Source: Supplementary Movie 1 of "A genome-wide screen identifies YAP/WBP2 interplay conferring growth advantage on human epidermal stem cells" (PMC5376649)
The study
The authors use pooled RNA interference screens in cultured primary human epidermal cells (normal human keratinocytes, NHKs) and in a skin squamous carcinoma line to look for genes that affect clonal growth. In the screens, cells are seeded sparsely on a layer of 3T3-J2 mouse fibroblasts (feeder cells, mitotically inactivated) and cultured for 14 days.

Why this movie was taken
It is part of the basic description of the culture system, showing what the authors call a typical epidermal stem cell colony. No gene knockdown or drug is mentioned for it. NHKs express the red fluorescent protein RFP (red); this marks the keratinocytes and is not described as a reporter of cell state. The grey image appears to be transmitted light, and the unlabelled cells are presumably feeders. Single panel. The printed clock runs from day 0, 0:00 to day 13, 18:00 over 332 frames, so about 1 h per frame (calculated, not stated). Scale bar 300 µm.

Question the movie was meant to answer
How do the RFP-labelled keratinocytes behave over about two weeks under these culture conditions, and does this change with time or position?

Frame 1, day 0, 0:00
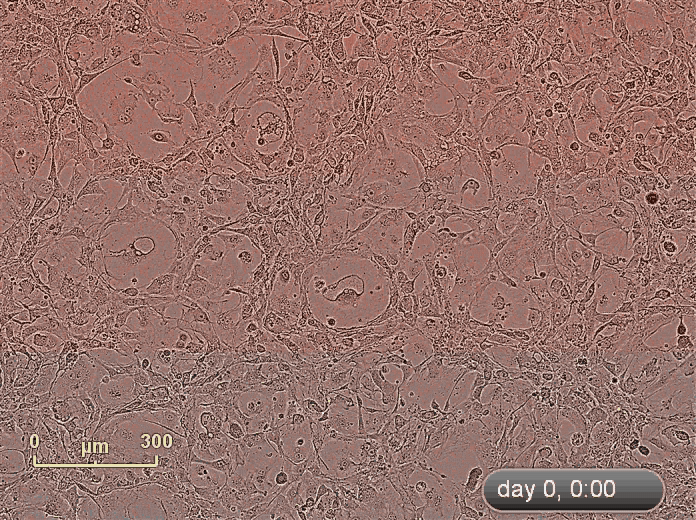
This culture pairs two cell types: human epidermal keratinocytes carrying RFP, seeded sparsely, and a layer of mouse 3T3-J2 fibroblasts that can no longer divide. In such co-cultures, feeders are known to supply matrix, growth factors and other support that let isolated keratinocytes attach and proliferate. A keratinocyte with high growth potential can then found a cohesive colony, its daughters held together by cadherin junctions and desmosomes, while cells with less potential divide a few times, enlarge and differentiate. Two weeks of filming tests how much one founder can produce, and whether movement and growth differ with colony age or between centre and edge. RFP reports keratinocyte identity, not stemness.

At day 0 the feeders dominate. Spindle-shaped and branched cells form a nearly continuous network around smooth, rounded areas up to about 200 µm across, which are probably very flattened, enlarged feeders, as expected of arrested fibroblasts, although some could be bare gaps. Small, dark rounded cells scattered among them could be newly seeded keratinocytes or dying feeders. No cell stands out by RFP; the diffuse signal crosses cell boundaries and is background, so founders cannot yet be identified. No colony exists yet.

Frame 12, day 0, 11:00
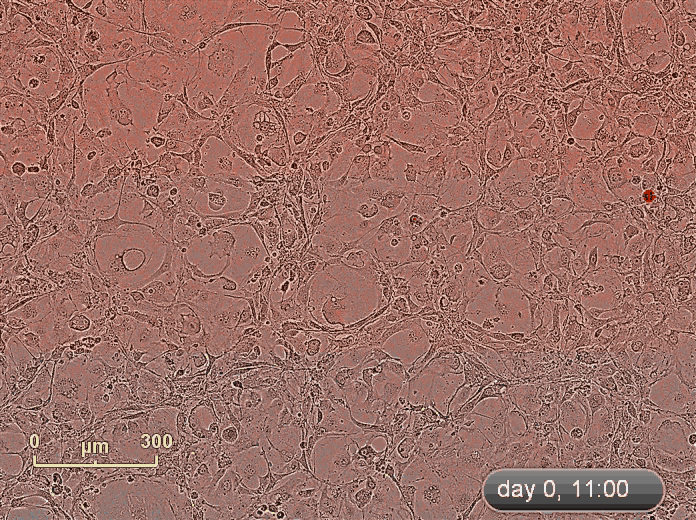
One rounded cell now stands out by RFP, making it the first candidate keratinocyte among the feeders. It was already there at day 0 as a dark, round body about 30 µm across, barely moved for hours, and became clearly RFP-positive only between about 7:00 and 9:00. RFP usually accumulates gradually, so this step probably reflects signal crossing the display threshold, or a change in the cell's focus or health, rather than sudden expression. Its failure to spread over 11 hours suggests that it is poorly attached, perhaps perched on the feeders, or dying; autofluorescence of a dying cell is also possible. It has not divided, so it is not yet a proven founder.

The feeders keep remodelling: spindle-shaped cells shift and re-align, while several large smooth areas hold their place. Granular, nucleus-like centres in many of these areas favour very flattened cells over bare gaps. No colony has formed.

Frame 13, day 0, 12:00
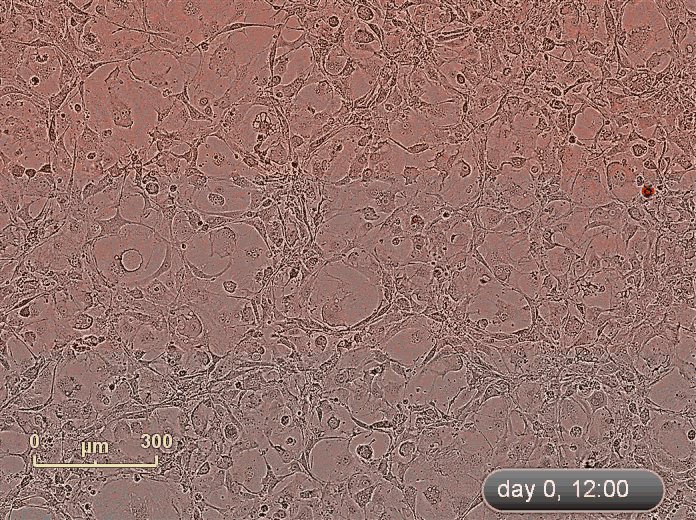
The co-culture is still in its attachment phase: over this hour the feeders rearrange, but no keratinocyte visibly spreads or divides. The RFP-positive cell remains single, compact and rounded, displaced by no more than about half its diameter. With no protrusions visible, that small shift is as likely to be passive, through tugging by the feeders beneath it, as active crawling.

A second rounded cell, near the middle of the field, carries a weak RFP spot in both frames, so the earlier note was too strict in counting only one candidate. The spot fills only part of the cell, so it could be a dim keratinocyte, engulfed RFP-containing debris or autofluorescence.

Among the feeders, slender cells change shape and reposition within the hour, while the large flattened areas keep their outlines. Arrested fibroblasts, then, remain motile and probably contractile: mitotic inactivation blocks division, not the actomyosin cytoskeleton.

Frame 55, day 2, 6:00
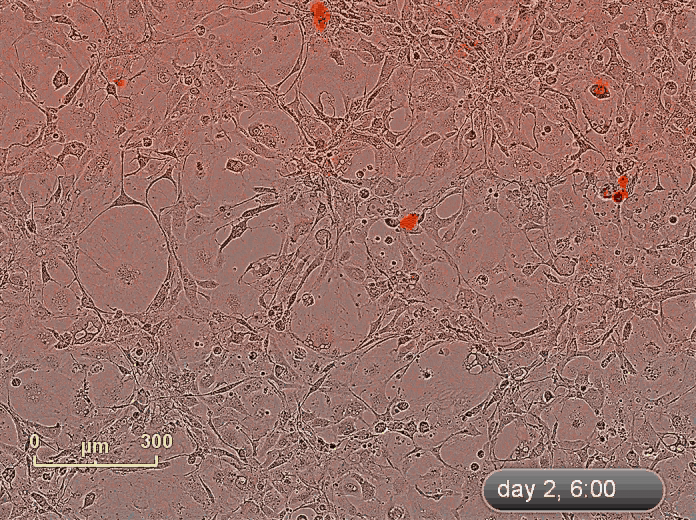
Over these 42 hours the keratinocyte population emerges from the feeder layer and its members begin to diverge. The mid-field cell gains RFP steadily and its labelled area expands from a speck to about 45 µm, while it stays within a few tens of micrometres of its starting place. That fits a living keratinocyte accumulating reporter and spreading or growing among the feeders, so the debris and autofluorescence explanations now look less likely. Two more RFP-positive patches strengthen through day 1, and a small one appears late. The topmost is now about 75 µm long and could be one stretched cell or a few touching cells; no division is resolved.

The first bright cell behaves differently: it stays single and round until day 2, 2:00, then within four hours flat RFP-positive bodies appear beside it while the dark, round body itself persists. Blebbing or fragmentation of a dying cell, a late attempt to spread, or a division would each fit.

In the upper middle of the field, feeders draw together into a radiating knot by the end of day 1, probably by contraction, and a few RFP-positive specks lie in it. No cohesive colony can be recognised yet.

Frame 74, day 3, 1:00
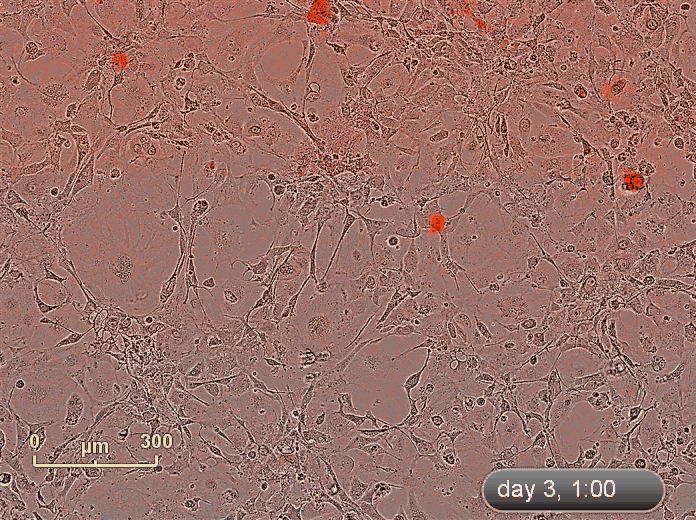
A keratinocyte colony is probably starting beside the feeder knot, while the bright cells remain separate units. From about day 2, 18:00 weak, granular RFP spreads out of the knot on its upper side, and by day 3, 1:00 it covers a finely textured patch of roughly 70 µm with nucleus-like outlines. Several small, weakly labelled keratinocytes packed together would give this appearance; debris taken up by feeders remains possible while feeders cover part of it.

The mid-field cell travels about 70 µm, mostly in a burst between 9:00 and 16:00, then stays beside a feeder process while its outline keeps changing. This is probably active crawling, although feeder traction could contribute. It remains one cell. The upper-left speck grows into a roughly 40 µm patch, consistent with RFP accumulation and spreading. At upper right, RFP separates from a dark round neighbour and becomes broader and dimmer, as expected if the labelled cell is flattening.

The bodies around the first bright cell gather into one rounded, mottled cell about 50 µm across by 19:00. That argues against simple fragmentation: a blebbing cell may have recovered, or separate cells may have clumped.

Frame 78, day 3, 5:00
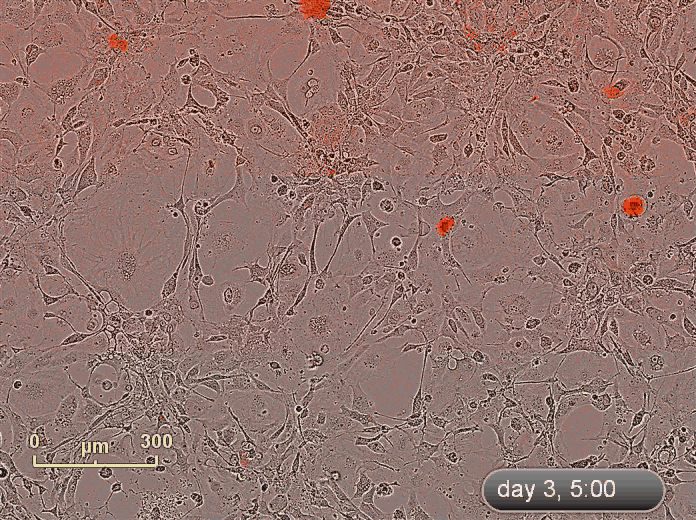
A small cohesive colony now stands out above the feeder knot, while the bright keratinocytes still move as single cells. The weakly RFP-positive patch has a smooth, rounded outline, is at least 75 by 90 µm and contains closely packed, small nucleus-like outlines. Its compact edge fits an epithelial island held together by cell-cell junctions better than scattered debris.

The mid-field cell alternates between elongated and compact shapes while shuttling about 25 µm one way and then 45 µm back, for a net gain of only about 20 µm. This looks like active crawling with little directional persistence, since feeder traction alone would not readily explain the repeated reshaping. The upper-left cell shifts about 45 µm, mostly toward the field's edge, with an irregular outline.

The mottled cell at the right jumps roughly 100 µm in the first hour, then drifts partway back as a smooth, round body. With no visible protrusions, it is probably loosely attached and rolling or being carried. It rounds for at least three hours, longer than typical mitosis, without dividing. It keeps its RFP, so its membrane has probably not ruptured.

The upper-right cell's broad patch draws in by 5:00, so its flattening was not lasting.

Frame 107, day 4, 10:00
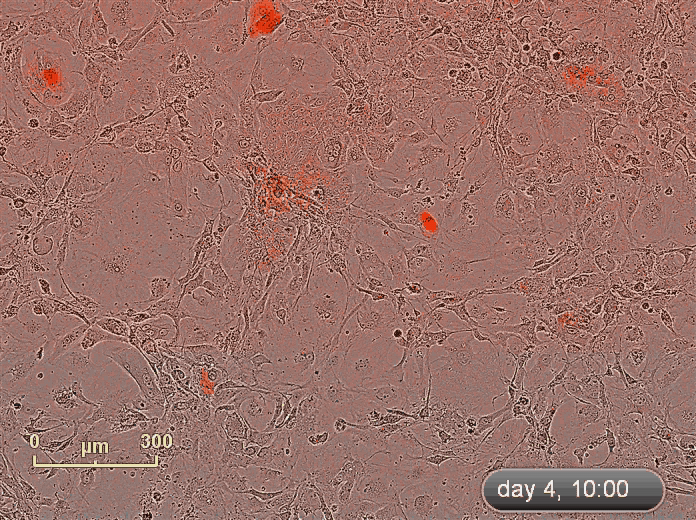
One small colony takes hold and expands while the poorly attached cell is lost. The weakly RFP-positive island above the feeder knot grows from under 100 µm to about 250 µm, and by day 4, 10:00 it is a smooth-edged sheet of several dozen small, tightly packed keratinocytes whose nuclei and nucleoli can be made out. Such a rise in cell number requires division, although no single mitosis is resolved. The feeder knot, already drawn together earlier, borders the sheet; RFP-positive granules in it could be keratinocytes beneath the feeders or labelled debris. Below the knot a second group of small, weakly labelled nucleated cells appears.

The round, mottled cell at right is carried about 100 µm over its last hours, stays rounded until day 3, 16:00 and is gone an hour later, most likely by detachment or lysis.

The upper-left cell travels nearly 200 µm and ends as a bright centre within a dim halo. The topmost bright cell or small cluster also moves, by over 100 µm. The mid-field cell keeps reshaping and shuttling within about 65 µm, still single.

At upper right, a weakly labelled group with several nuclei moves in from the side and meets the first patch around 5:00, so this broader patch reflects probable aggregation.

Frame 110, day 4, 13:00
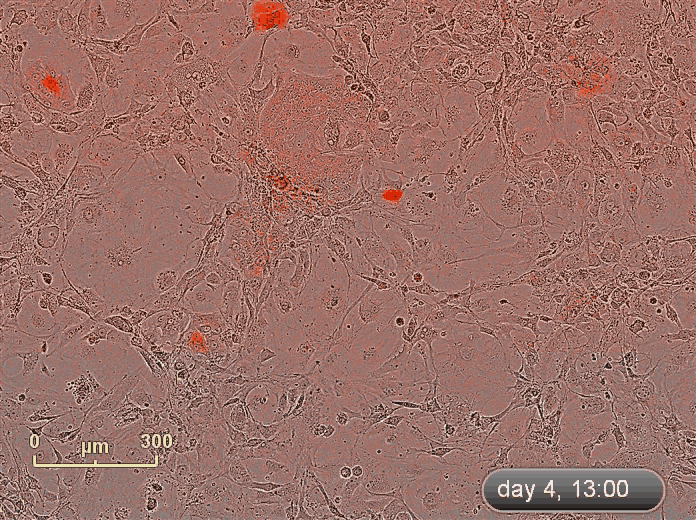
Collective growth and solitary migration now run side by side. The young colony above the feeder knot keeps a continuous, smooth upper margin over packed small nuclei, about 250 µm across, with feeders beginning to lie along it; three hours are too short to measure its growth.

The mid-field keratinocyte outside it migrates with direction, covering about 110 µm net in three hours at roughly 35-55 µm per hour. Each hourly step takes it closer to the knot and colony, so the earlier picture of low persistence and local shuttling does not fit this phase. Its outline changes hourly while its RFP stays compact, which fits active crawling; pulling by the contracted feeders, or a cue from them or the colony, could set the direction. It remains one cell.

The brighter keratinocyte at lower left also travels about 100 µm, but neighbouring feeders rearrange with it, so it may be partly carried. The topmost and upper-left cells barely move, showing that motility differs between cells. The upper-right patch becomes more diffuse.

Two adjoining round, unlabelled cells appear low in the field by 12:00 and persist. They could be fresh daughters, but rounded or settling feeders are equally plausible.

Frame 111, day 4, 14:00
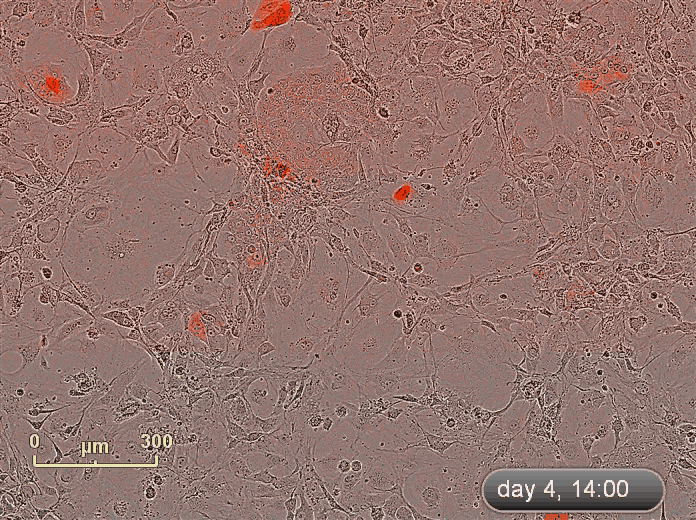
The colony above the feeder knot is a cohesive sheet of small keratinocytes, now about 250 by 300 µm, while a bright single cell outside it changes direction. The mid-field cell moves roughly 25 µm away from the knot while its outline tilts, so its directed run was brief and steady pulling or guidance by the knot now looks less likely. Most of the field, including the feeders, is shifted by about 15 µm, so the lower-left cell's apparent 35-40 µm displacement is only partly real. The topmost bright cell or cluster lengthens.

At upper right, a brighter compact part becomes distinct from a dimmer part that holds several nuclei, which supports a small group of keratinocytes rather than one spreading cell.

Within and around the knot, labelled granules persist although background falls, so some signal there is real. Just below it, weak RFP surrounds a cluster of small nucleated cells, favouring a second keratinocyte group there.

The round, unlabelled pair has not flattened after about two hours, making fresh daughters less likely. The patch at the lower edge could simply have entered view with the shift.

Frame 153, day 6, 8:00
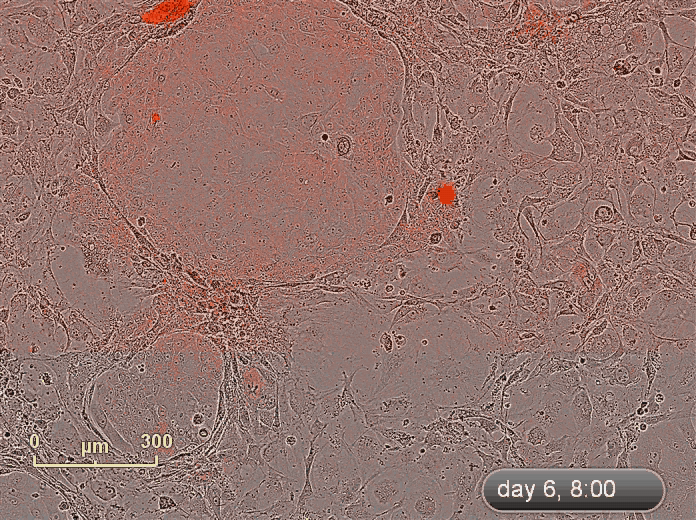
The keratinocyte colony now expands rapidly through the feeder layer, from about 250 × 300 µm to about 750 µm, roughly a sevenfold gain in area over 42 hours. Nuclei in its interior become sparser, by a rough count about half as dense, so cells enlarge and flatten as the sheet grows; spreading at that scale cannot supply the whole gain, so cell number must also rise several-fold, though no mitosis is resolved. The smooth, continuous margin fits a cohesive epithelium. Feeders align along it in a compressed rim, and keratinocyte colonies on this feeder line are known to push surrounding feeders away (PMC5801505). One unlabelled cell stays enclosed and finally rounds up, probably a trapped feeder.

Below the feeder knot, small islands of weakly labelled cells join into a second sheet. At upper right the RFP-positive group reaches about ten nuclei and 110-125 µm around day 5, 2:00 to 8:00, then disperses or loses signal instead of expanding.

The bright cells are not the colony's evident founders: the mid-field cell remains single outside the margin, and the topmost cell or cluster shifts along the rim. Rapid division may dilute RFP in the colony, or its cells may simply be thinner or express less.

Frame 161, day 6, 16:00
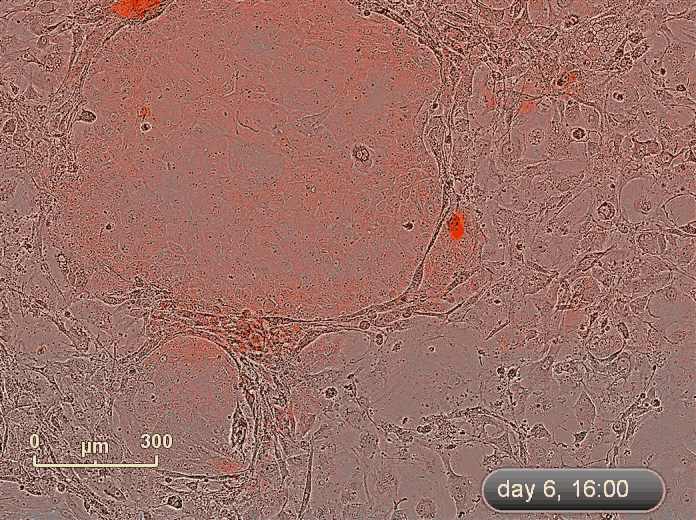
The colony keeps growing as a whole sheet, not just by crawling at its rim. It widens from about 750 to 900 µm in eight hours. Spots inside it, including the enclosed round cell, move outward and about 11-15% apart, nearly matching the margin's widening and implying an area doubling time of roughly 15-24 hours. Division or spreading throughout the sheet is therefore likely, though no mitosis is resolved.

The right and lower margins advance about 10 µm per hour, drawing neighbouring feeders into a thin, taut belt. The feeder knot is displaced and flattened against the second sheet. At the lower left, the belt's old line is lost late, and the keratinocytes appear continuous with labelled cells beyond it, perhaps by passing underneath.

The mid-field bright cell ends elongated along the belt, still outside; the topmost cell or cluster slides along the rim. Below, a branched, unlabelled cell retracts into a bubbly, rounded body, probably a dying feeder.

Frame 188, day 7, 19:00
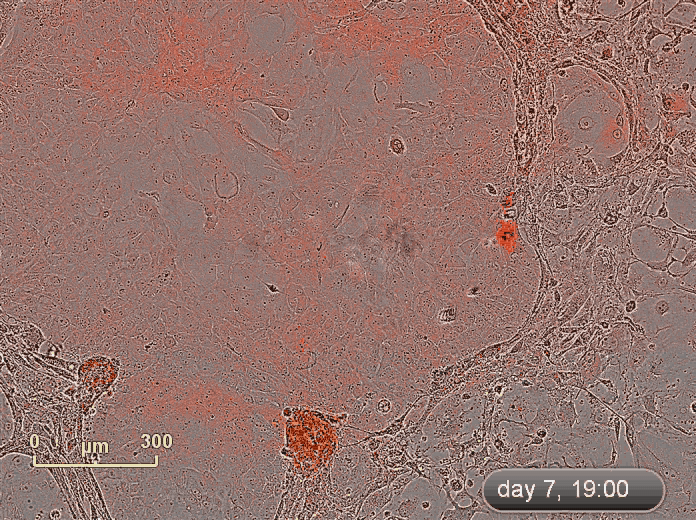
The colony now clears feeders by breaking their belts and fuses with its neighbour. At the right, keratinocytes already extend past the belt, which thins to a strand by 20:00 and is broken by day 7, 1:00. Its retracted remnants lie beside the bright cell, so the strand was probably under tension. The colony continues past this cell, leaving it inside the margin.

The belt above the second sheet fails between about 6:00 and 10:00. Its feeders gather into two compact knots, while the keratinocytes form one continuous sheet between them; cadherin junctions probably join the two. RFP in the knots strengthens as they condense, perhaps from trapped keratinocytes or debris.

The upper-right margin averages about 7 µm per hour, but interior stretching falls from about 2% in area per hour to about 1%, so growth is slowing from within. RFP becomes patchier, perhaps from uneven thickness, early stratification or trapped feeders. The topmost bright group is no longer in view.

Beyond the right belt, an RFP-positive island of about ten nucleated cells, roughly 190 µm across, becomes ringed by feeders around 11:00. By 19:00 one pale cell about 140 µm wide occupies much of it, as expected of a limited colony whose cells enlarge and differentiate.

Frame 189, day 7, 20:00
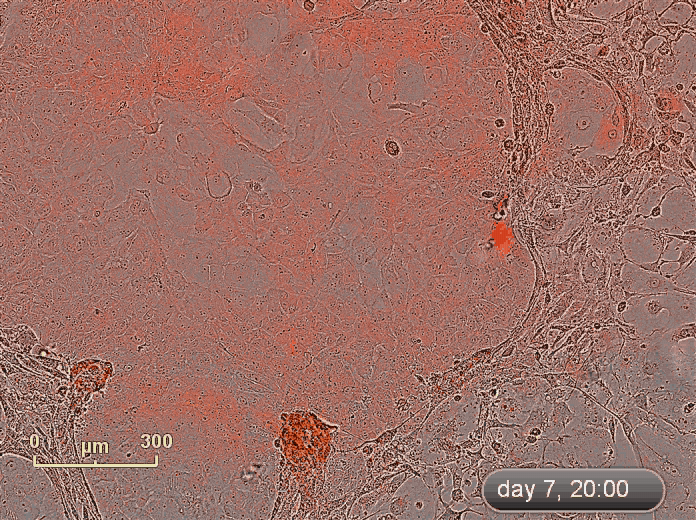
The fused colony holds its boundary this hour. The margin beside the bright cell sits about 20 µm further in, but the whole field, including feeders far beyond the belt, is displaced equally, so this is image positioning and not retreat, and one hour is too short to judge growth. The belt below that cell and two thin links to the larger knot, one from its pointed corner and one lower down, remain intact, so some feeder links still resist the advance.

Several dark or refractile bodies over the sheet are gone from their places, probably loosely attached dead or shed cells drifting away, while a granular round cell in the upper middle stays. Smooth, weakly labelled areas persist, and an elongated one, about 150 µm long, is now clearly outlined near the centre-left. These are much larger than the surrounding keratinocytes, which fits flattened differentiating cells or trapped feeders; the frames cannot separate them. RFP looks more even across the sheet, but one frame cannot establish rising expression.

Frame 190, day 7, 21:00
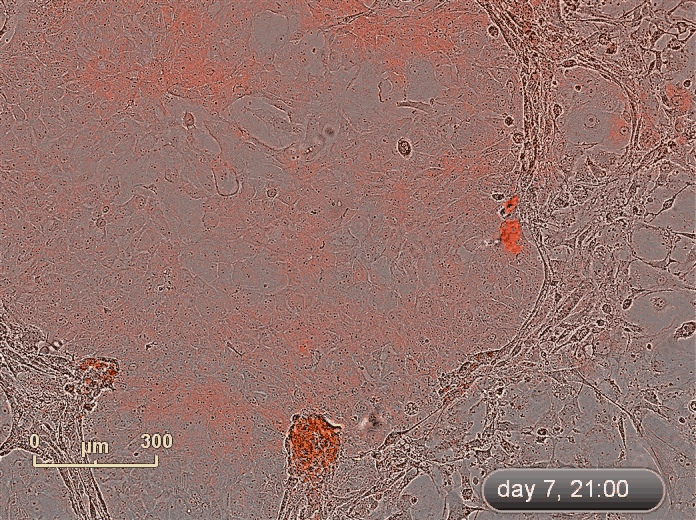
The fused colony and its feeders change little this hour. The enclosed round cell, bright cell, belt, larger knot and distant feeders all return by the same 20 µm or so, reversing the previous displacement of the whole field, so neither step is tissue movement and the margin had not retreated. Any real advance is too small to detect in an hour.

The larger knot becomes rounder, and the thin tether at its pointed corner can no longer be followed. It has probably let go, letting the contracted feeders draw into a ball, although it could be hidden; the lower strand to the belt remains. The belt below the bright cell is continuous.

The smaller RFP-positive body above the bright cell is more evident, but no division is resolved. RFP across the sheet is weaker again, so its earlier evenness was probably display variation. The large, smooth areas persist, so they are lasting territories on this time scale, though their identity stays open.

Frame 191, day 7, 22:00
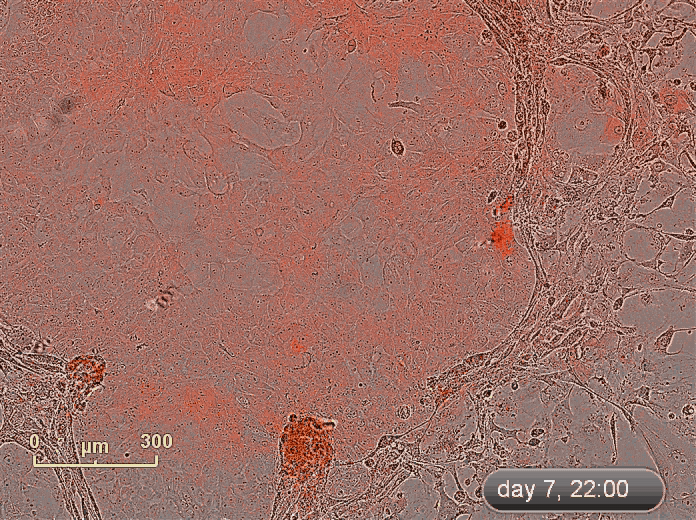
The fused colony holds its boundary again. Margin, belt, bright cell, enclosed round cell and distant feeders are all displaced by the same 20 µm or so, once more the whole image and not the tissue, so the past three hours show no measurable advance or retreat.

The feeders still pull locally. The smaller RFP-positive knot becomes more compact, which fits continued actomyosin contraction after the belt broke. The larger knot's corner tether stays lost, and the projecting corner shortens, as expected if tension on it has been released. A separate, lower strand, present for the past hours, still joins this knot to the remaining belt.

The bright cell tapers and changes outline without dividing or moving along the margin, so it remains alive to reshaping, or is deformed by its neighbours.

The large smooth areas stay pale while RFP appears stronger across the sheet, probably from display variation. Their pallor could mean trapped, unlabelled feeders or very thin keratinocytes.

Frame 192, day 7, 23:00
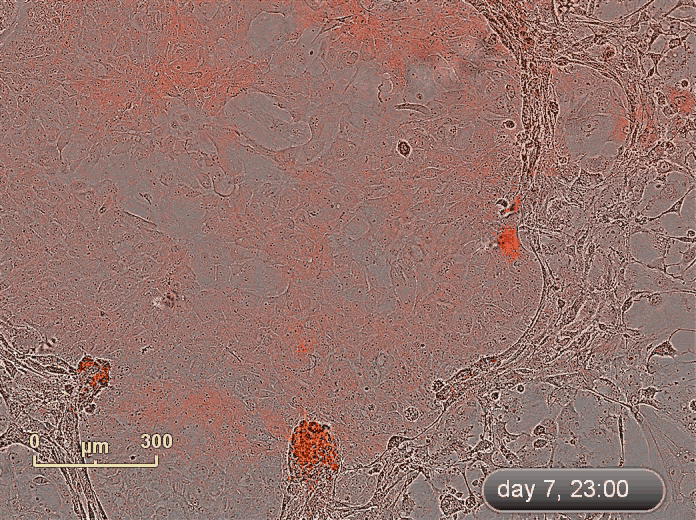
The fused colony neither advances nor retreats measurably this hour; another uniform displacement of the whole field, about 15-20 µm, accounts for the apparent movement of margin, belt and knots.

The feeders show the clearest local change. The larger knot loses its angular upper corner and rounds into a dome while keeping its lower strand to the remaining belt, as expected if contraction and cell-cell adhesion are pulling it into a ball with one anchor still holding.

The bright cell draws in its tapered end and becomes blockier without dividing, so it is still reshaping. The smaller labelled body above it lies against curved, refractile bodies, possibly a rounding or dying cell.

Across the belt, a pale cell of roughly 150 µm with a visible nucleus sits inside the small RFP-positive island, bordered by labelled cells and ringed by feeders. It is therefore probably an enlarged, differentiating keratinocyte of a limited colony. Its likeness to the smooth areas inside the main sheet makes very flat keratinocytes a serious explanation for those too, although trapped feeders remain possible. RFP in the sheet weakens again, probably display variation.

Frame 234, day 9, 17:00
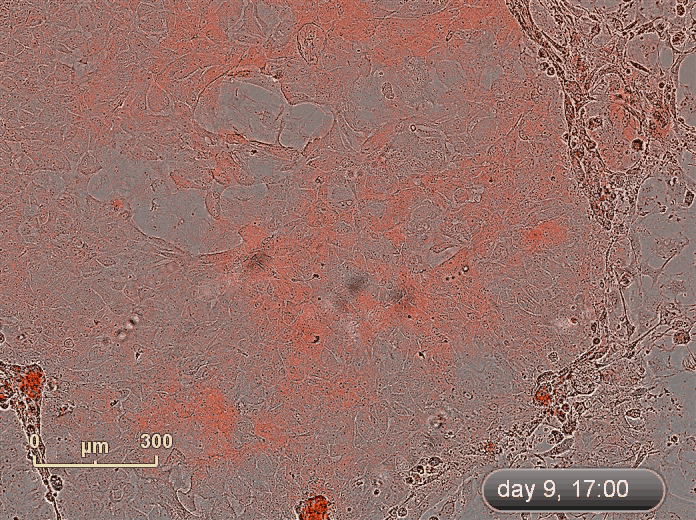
The fused colony's growth shifts to its outskirts as its interior stops expanding. Landmarks inside the sheet separate by a further 4-8% until about day 8, 15:00, then hardly at all, and local cell movement falls as well. Yet relative to those landmarks the right margin and the left and lower feeder knots keep moving outward at about 4-5 µm per hour, roughly 200 µm over 42 hours. Crowding, differentiation or depleted medium could quiet the centre while peripheral cells still grow, spread or pull outward.

Feeder resistance breaks down locally. The larger knot has lost its strand by day 8, 6:00, and the lower-right belt breaks into rounded clumps. The enclosed round cell also vanishes by then, probably shed. The small RFP-positive island beyond the right belt is compressed between feeders instead of growing.

The bright cell is overtaken and ends about 150 µm inside the margin. Its label broadens, separating for a time into brighter and dimmer parts, so it flattened into the sheet or perhaps divided.

The smooth areas enlarge, reaching about 200 µm, with sharper rims bordered by elongated keratinocytes. Spreading differentiated cells, displaced feeders or opening gaps are all plausible. RFP patches persist across many hours, so some unevenness is real.

